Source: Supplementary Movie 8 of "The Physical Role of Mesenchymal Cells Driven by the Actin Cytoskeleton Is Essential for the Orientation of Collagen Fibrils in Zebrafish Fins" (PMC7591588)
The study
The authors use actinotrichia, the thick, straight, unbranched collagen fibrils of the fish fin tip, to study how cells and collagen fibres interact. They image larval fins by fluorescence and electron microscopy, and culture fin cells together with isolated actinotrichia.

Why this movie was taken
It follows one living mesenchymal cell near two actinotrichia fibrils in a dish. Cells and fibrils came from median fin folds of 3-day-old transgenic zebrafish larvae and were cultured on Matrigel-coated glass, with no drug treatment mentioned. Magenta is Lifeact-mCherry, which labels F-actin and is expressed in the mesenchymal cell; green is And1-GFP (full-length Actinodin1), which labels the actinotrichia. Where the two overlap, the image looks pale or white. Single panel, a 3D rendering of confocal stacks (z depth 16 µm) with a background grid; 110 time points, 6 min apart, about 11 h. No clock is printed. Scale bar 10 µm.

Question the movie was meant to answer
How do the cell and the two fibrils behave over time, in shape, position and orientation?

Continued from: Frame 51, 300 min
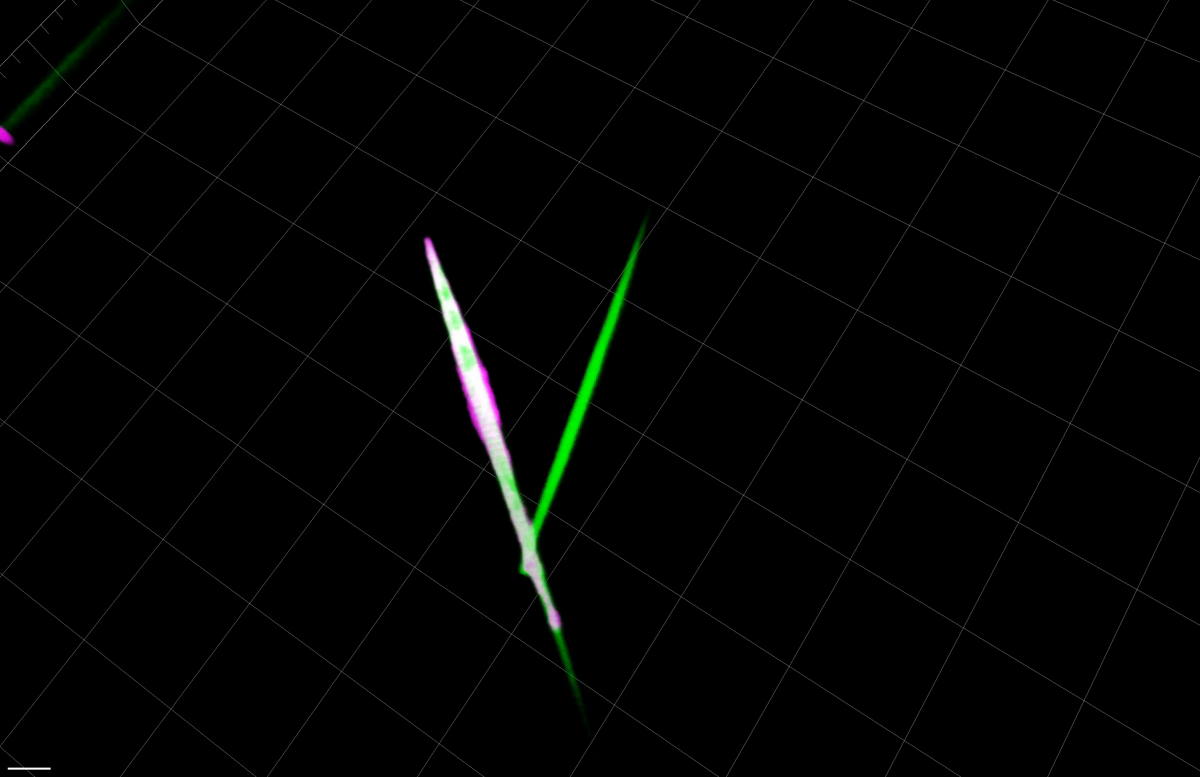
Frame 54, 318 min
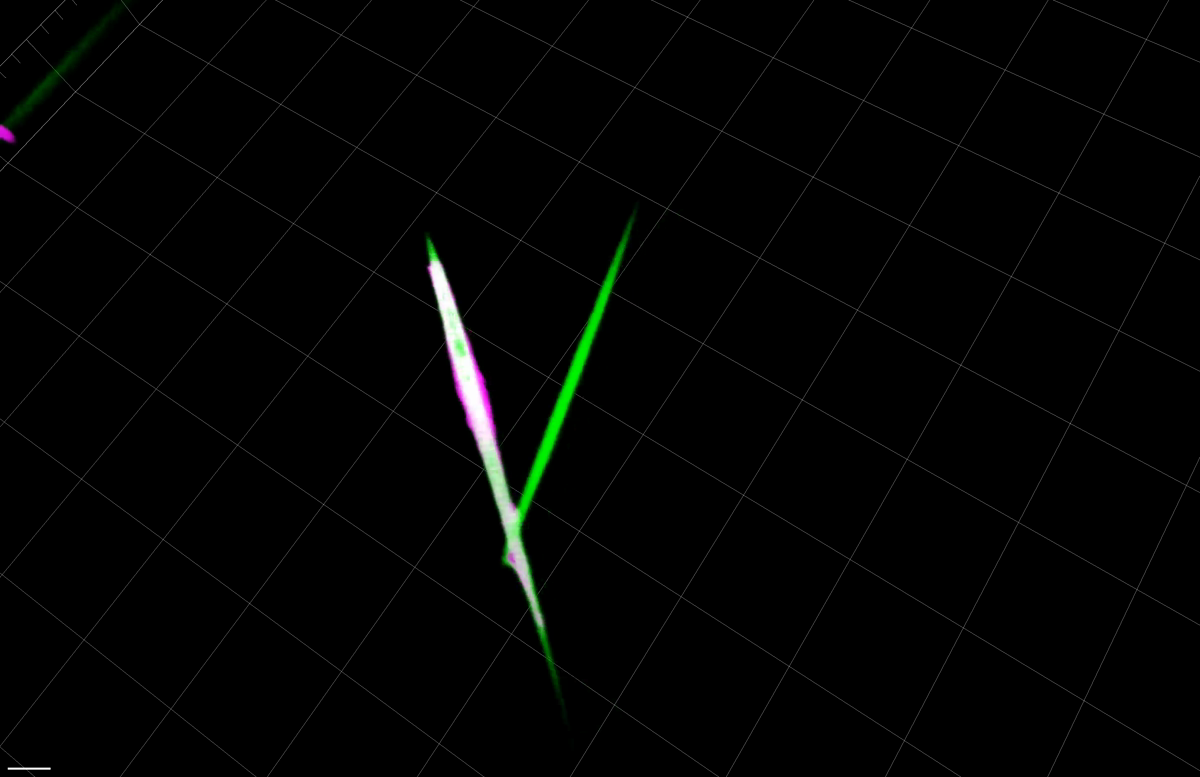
The cell now retracts its rear toward the crossing while keeping its front extended, the first hint in this stretch of a migration cycle along its own actinotrichium. The leading process reaches a few micrometres farther by 306 min and then holds about 20–23 µm past the crossing. From 312 min the opposite end withdraws, uncovering about 7 µm of And1-GFP-labelled tip and shortening the cell from about 94 to 88 µm. The remaining rear fills in with Lifeact as fibril-rich gaps close, probably because cytoplasm and cortex gather there. The swelling hardly moves, so whole-cell translocation is not established.

The front knob disappears by 306 min, so it was transient. Lifeact instead concentrates beside the second fibril's stub, in a small web joining the leading process, a plausible adhesion against which actomyosin could pull the rear in.

The inter-fibril angle barely changes, from about 37° to 36°. Both rods turn slightly in the same direction and their crossing shifts about 4 µm, so they move mainly as a coupled, still-straight pair.

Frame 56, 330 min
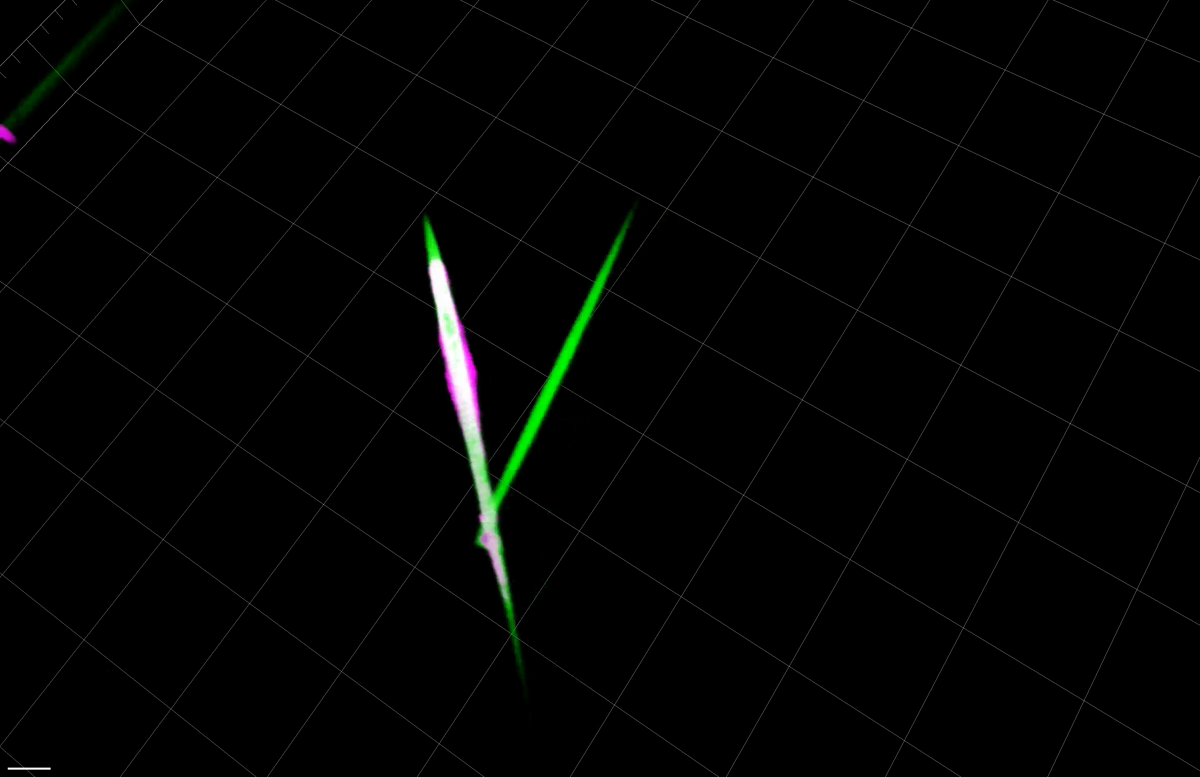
The cell now shortens while the two actinotrichia swing together as one locked unit. Both rods turn about 4–5° in the same direction, so the angle stays near 36°. Their crossing keeps its place on each fibril, the firmest coupling so far. The pair pivots near the bare far end of the second fibril, probably held there by Matrigel. A distant fibril stays still, which rules out stage drift.

The cell shrinks steadily from about 88 to 80 µm. Its rear edge keeps its place in the dish to within about 1 µm, while about 5 µm more of the And1-GFP-labelled tip slides out past it. The swelling rides with its rod, and the leading process withdraws a few micrometres along it. Rod and cell body therefore move rearward past a stationary rear edge, which weakens the migration cycle suggested at 318 min. The rear may be gripping the Matrigel, although retraction that happened to match the rod's slide would look the same.

The Lifeact spot beside the second fibril's stub persists, consistent with an adhesion clamping the rods. Contraction inside the pair cannot by itself turn it, so traction on the Matrigel, or local fluid motion, is also needed.

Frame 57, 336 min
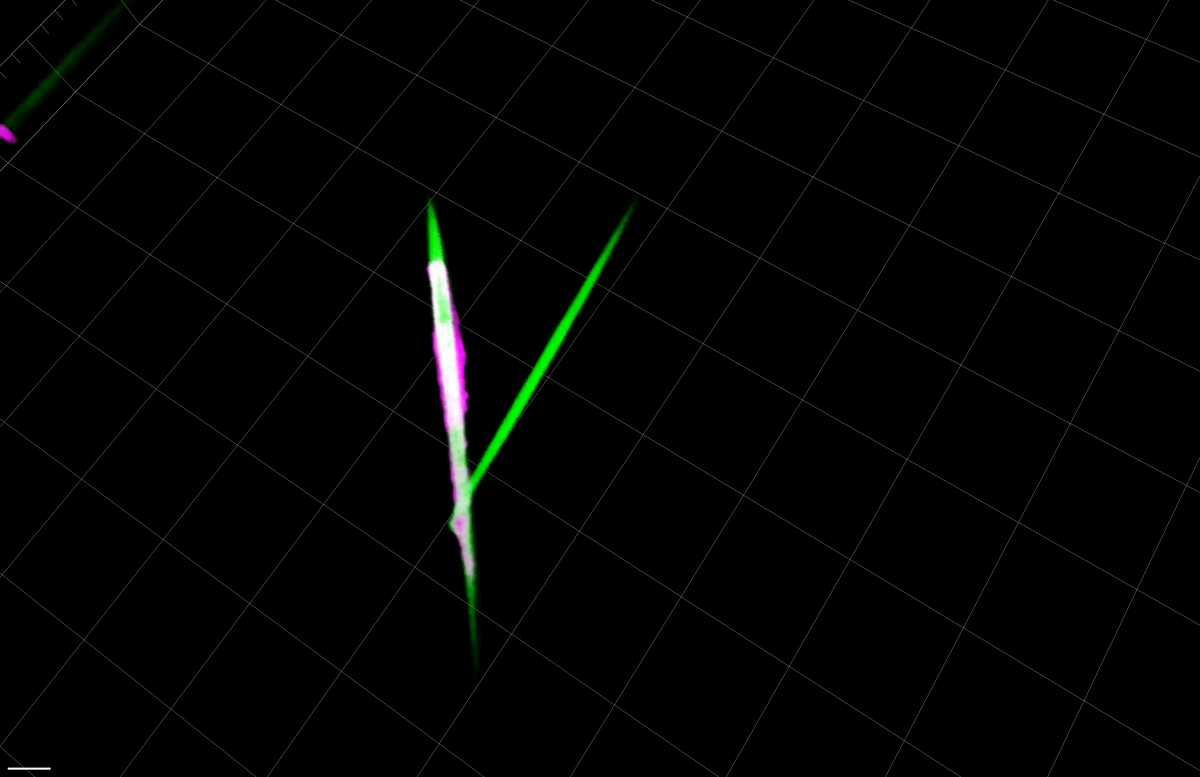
The cell keeps contracting along its actinotrichium, and the locked pair swings on in the same direction, now faster. Both rods turn about 5–6° in one interval, compared with 4–5° over the previous two, leaving their angle near 36°. They again pivot about the second fibril's bare end, probably held in Matrigel, while the bare end of the cell-bearing rod sweeps about 13 µm. The crossing stays at the same place on each rod, beside a persistent Lifeact spot at the stub, consistent with an adhesive clamp.

The cell shortens from roughly 80 to 73 µm. Its rear uncovers another 4 µm or so of And1-GFP-labelled tip, and its leading process draws back 2–3 µm toward the crossing. Lifeact broadens along the swelling's flanks, suggesting that cortex and cytoplasm gather there as the ends retract.

The rear edge again holds its place in the dish while the fibril tip slides past it, making a Matrigel grip there more likely. Actomyosin pulling the rod through such a grip could supply the outside traction needed, though fluid-driven swinging plus ordinary retraction could look similar.

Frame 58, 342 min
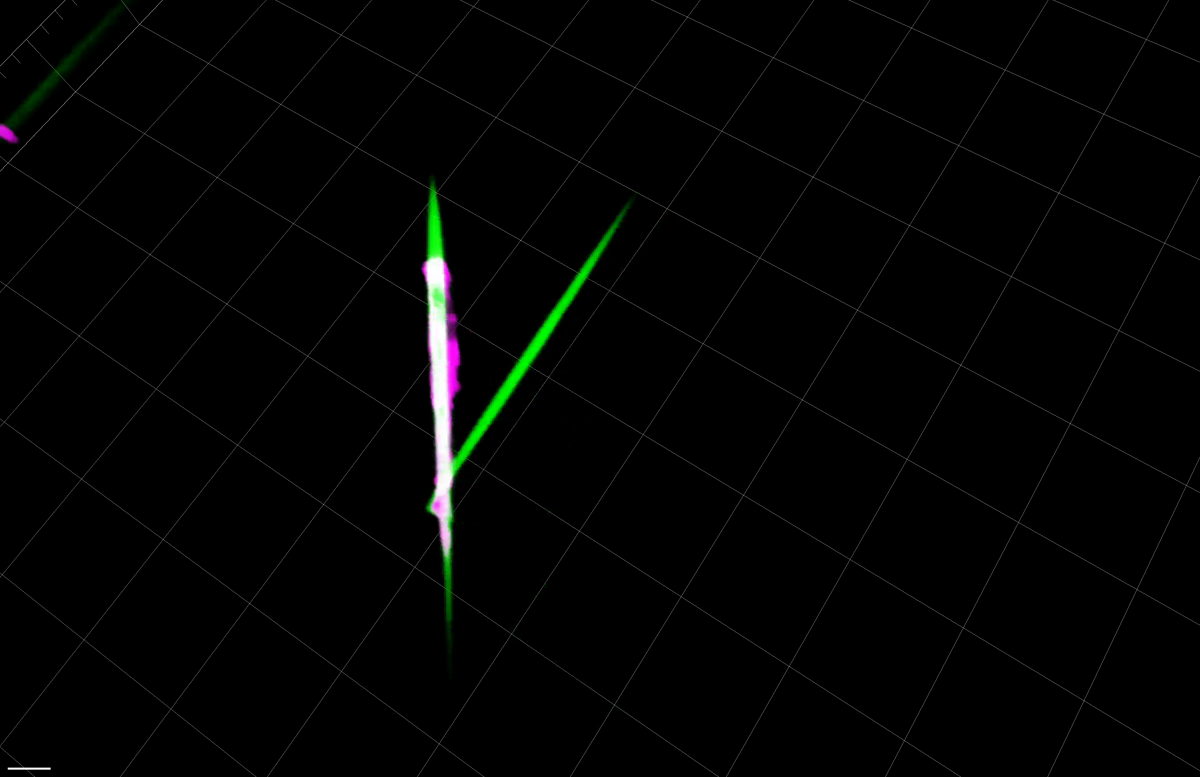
The cell keeps contracting, now almost entirely from its rear, and the locked pair turns on more slowly. Both actinotrichia rotate about 4° in the same direction, leaving their angle near 35°. The second fibril's far end again serves as the pivot.

The cell shortens by about 5 µm, to roughly 70 µm. Its front and the crossing hold their places on the cell-bearing rod, while its rear edge stays put in the dish and the bare And1-GFP tip slides about 5 µm past it. This repeats the 336 min pattern and strengthens the idea that the front clamps both rods, the rear grips Matrigel, and actomyosin draws the rods rearward. Such an off-centre pull would turn the pair this way.

Lifeact now flares on both sides of the rear edge, consistent with adhesion or bunched cortex. The main bulge also stays in place as its rod slides by, so the body shifts toward the crossing relative to the rod. Passive swinging with matching retraction remains possible. Both rods stay straight.

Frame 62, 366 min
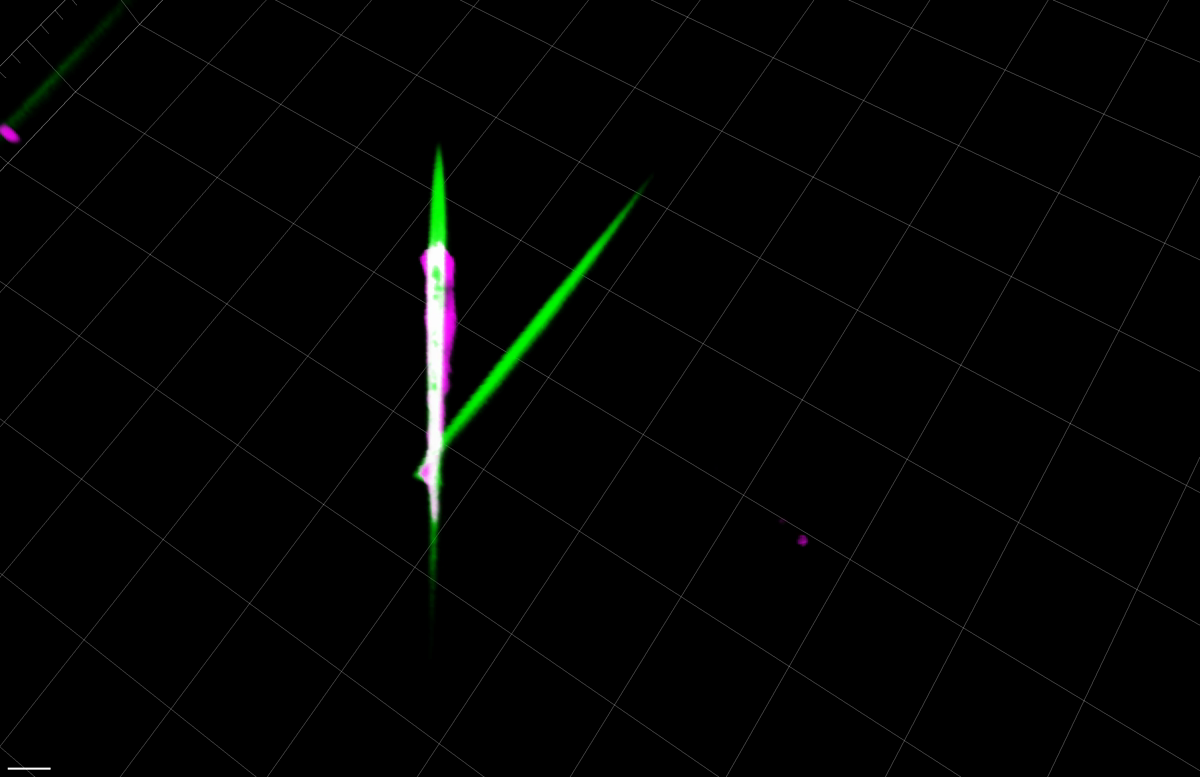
The cell goes on contracting and drawing its clamped pair of actinotrichia rearward, but the pull fades. The cell-bearing rod slides about 8 µm along its own length, mostly by 354 min, while the cell shortens from about 68 to 63 µm. The rear uncovers another 4 µm or so of And1-GFP-labelled tip. The crossing keeps its place on both rods, beside the Lifeact spot at the stub, and a distant fibril stays still.

The rear edge now moves about 3 µm along with the rod, so its suggested Matrigel grip is partial or slipping. The second fibril's far end, the earlier pivot, shifts about 6 µm, starting after 348 min, so that anchorage also yields. This fibril turns about 5° against 3° for its partner, easing the angle open by roughly 2°. It also looks wider from 354 min, probably through a change in depth or tilt rather than growth.

Lifeact becomes more continuous along the swelling's flank, consistent with cortex gathering as the cell shortens. Passive drift of the loosened pair remains possible.

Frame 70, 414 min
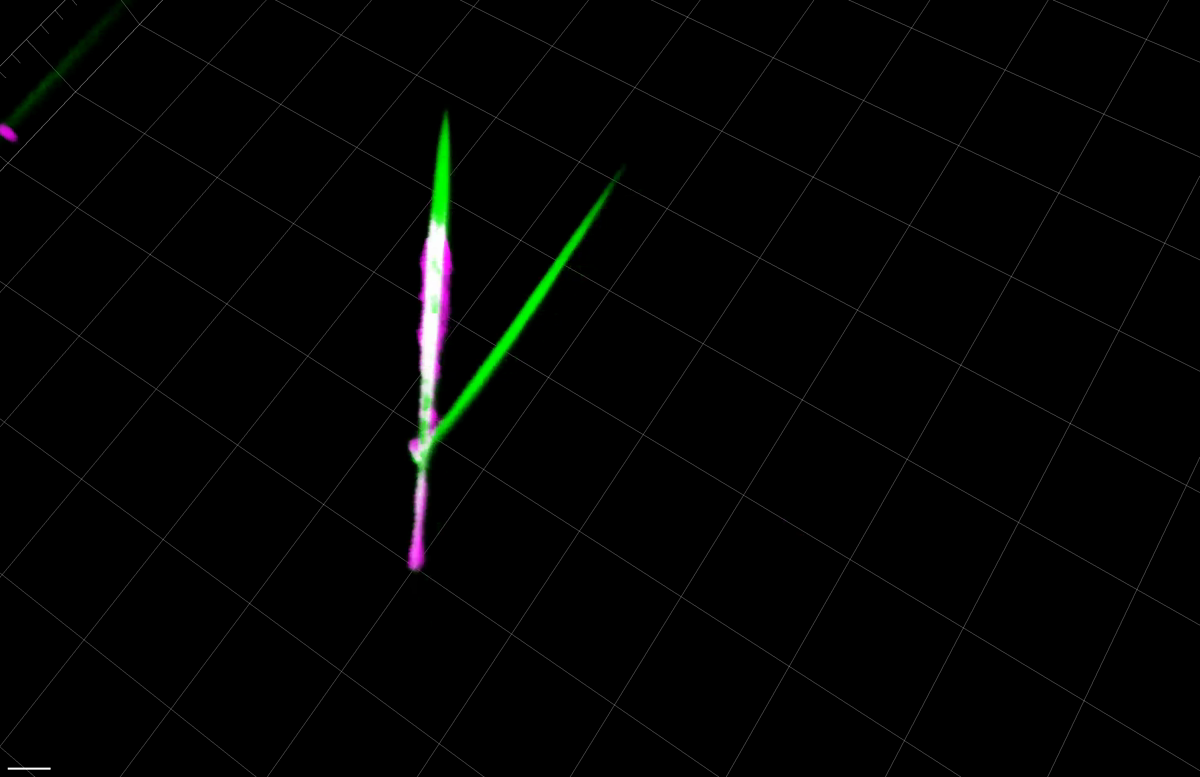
The cell reverses its contraction and re-extends along its actinotrichium, from about 63 to 81 µm, returning to its length before the shortening. Its leading process forms a Lifeact-rich knob by 384 min, then thins and lengthens, mainly after 396 min, from about 17 to 26 µm past the crossing, where its tip reaches the last visible And1-GFP. The rear stays within a few micrometres of its place on the fibril, so the front does most of the advancing.

Meanwhile the cell-bearing rod moves 7–8 µm rearward through the crossing, mostly by 384 min, carrying the rear with it and turning about 3–4°. The second fibril barely moves at first and its stub shortens by a few micrometres, so the adhesive clamp proposed earlier must slip or remodel on both rods. A front gaining ground while its rod slides back fits actomyosin traction.

At 390 min the cell touches the second fibril's long arm with a thin Lifeact-bearing spike reaching about 10 µm from the crossing. The spike has mostly withdrawn by 396 min and the fibril does not turn inward, so this brief contact probably never bears load. Lifeact then reappears on the stub and persists in the fork as the second fibril turns about 4° inward in the last interval, narrowing the angle to about 31°. Renewed grip and pulling probably explain this, though passive drift remains possible. Both rods stay straight.

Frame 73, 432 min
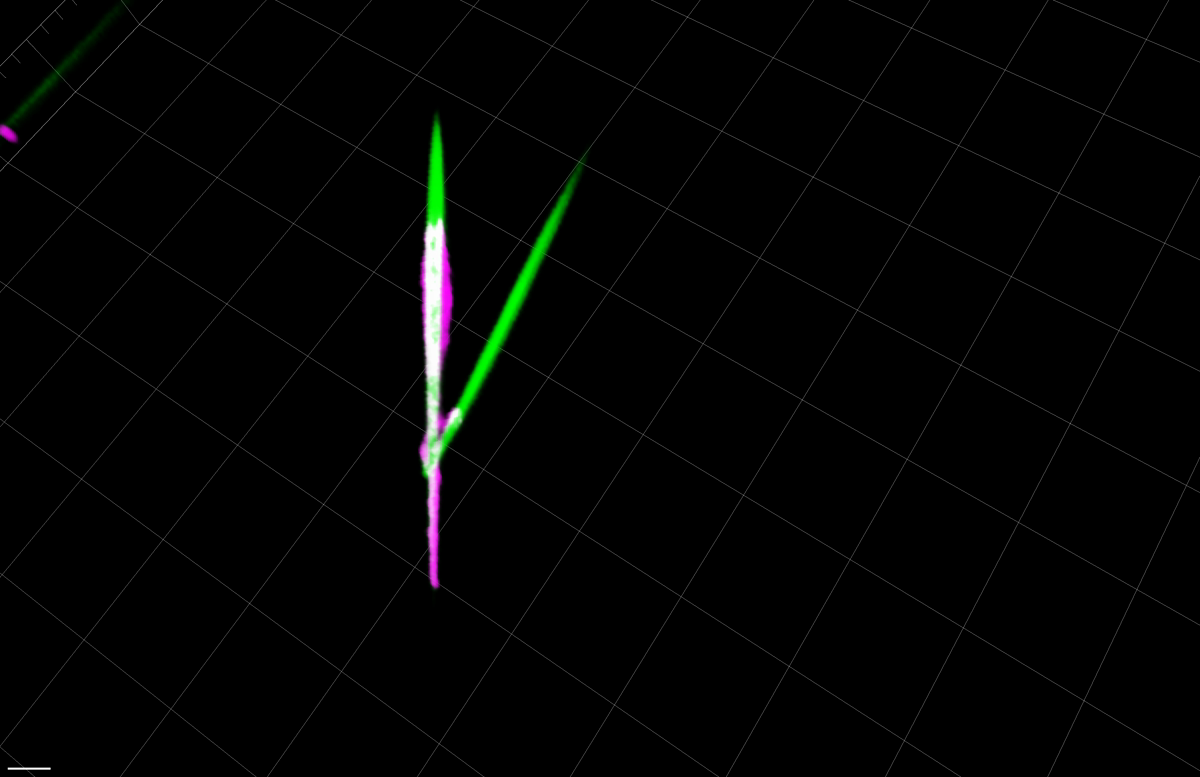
The cell bridges the fork and takes hold of the second actinotrichium's long arm, drawing the two rods closer together. Apart from the brief touch at 390 min, the branch and the Lifeact signal had mainly involved that fibril's short stub. By 426 min a small Lifeact-bearing contact again dots the long arm, and by 432 min it is a distinct patch reaching from about 10 to 16 µm from the crossing, joined to the cell by a short web. Actomyosin pulling there would have more leverage than at the crossing.

The second fibril turns about 9°, almost all after 420 min, sweeping its far end about 10 µm. The cell-bearing rod turns 3–4° the same way, so the angle narrows from roughly 31° to 26°. Because turning and contact appear together, the narrowing fork may instead have brought the fibril within reach, with adhesion following. The distant fibril stays still, excluding stage drift.

The rear holds while the leading process thins and gains a few micrometres, stretching the cell to roughly 87 µm. Closure therefore needs no whole-cell shortening, favouring local contraction. Both rods stay straight.

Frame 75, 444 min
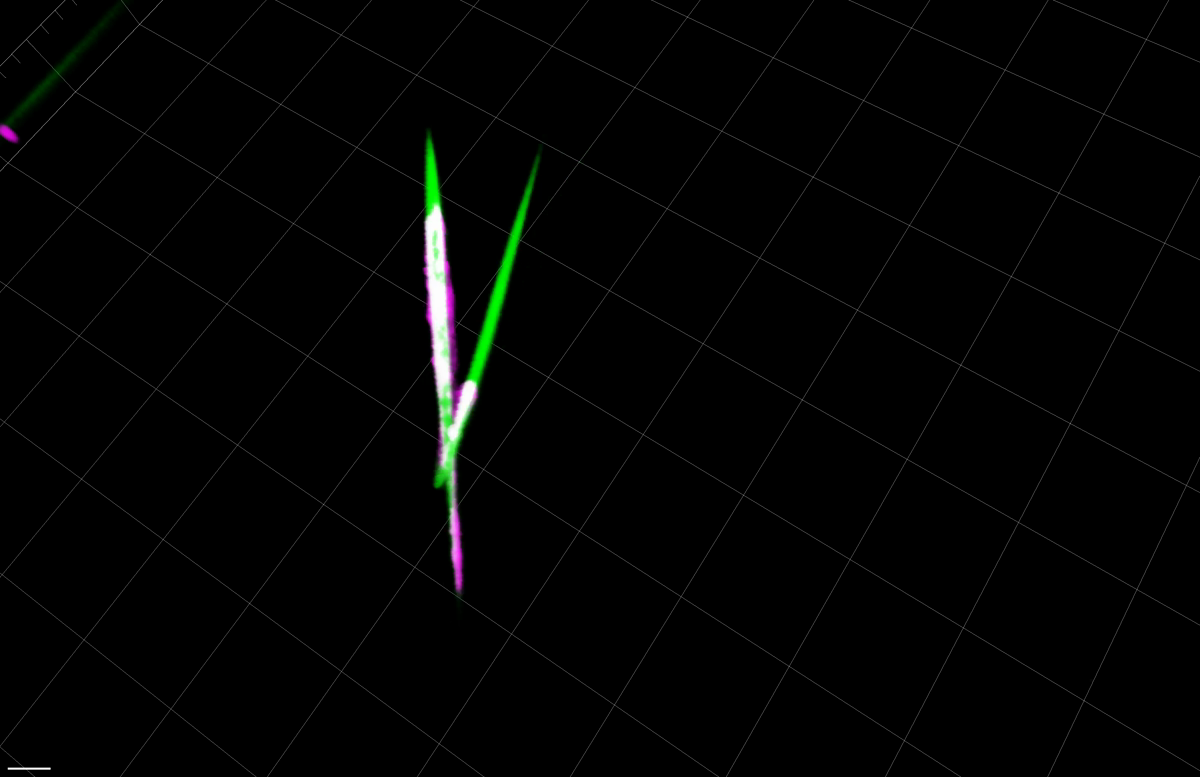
The cell turns its new contact into a full branch along the second actinotrichium, zipping the fork narrower. By 438 min the small patch on the long arm has become a continuous Lifeact-bearing sleeve running back to the crossing, and by 444 min its tip has gained about 7 µm in all. The stub loses most of its Lifeact and pokes out bare, so the cell seems to shift its hold from the short arm to the long one.

The second fibril turns another 10° or so, spread evenly over both intervals, and the cell-bearing rod about 4° the same way, closing the angle from roughly 26° to 20°. Because closure continues after contact, actomyosin pulling through the branch is now more plausible, although a closing fork also makes spreading easier.

The cell's opposite end re-covers about 7 µm of its fibril tip while the leading process nearly holds its place on the rod. The cell therefore lengthens slightly, again arguing against whole-cell shortening. The shared turn still needs outside traction or drift.

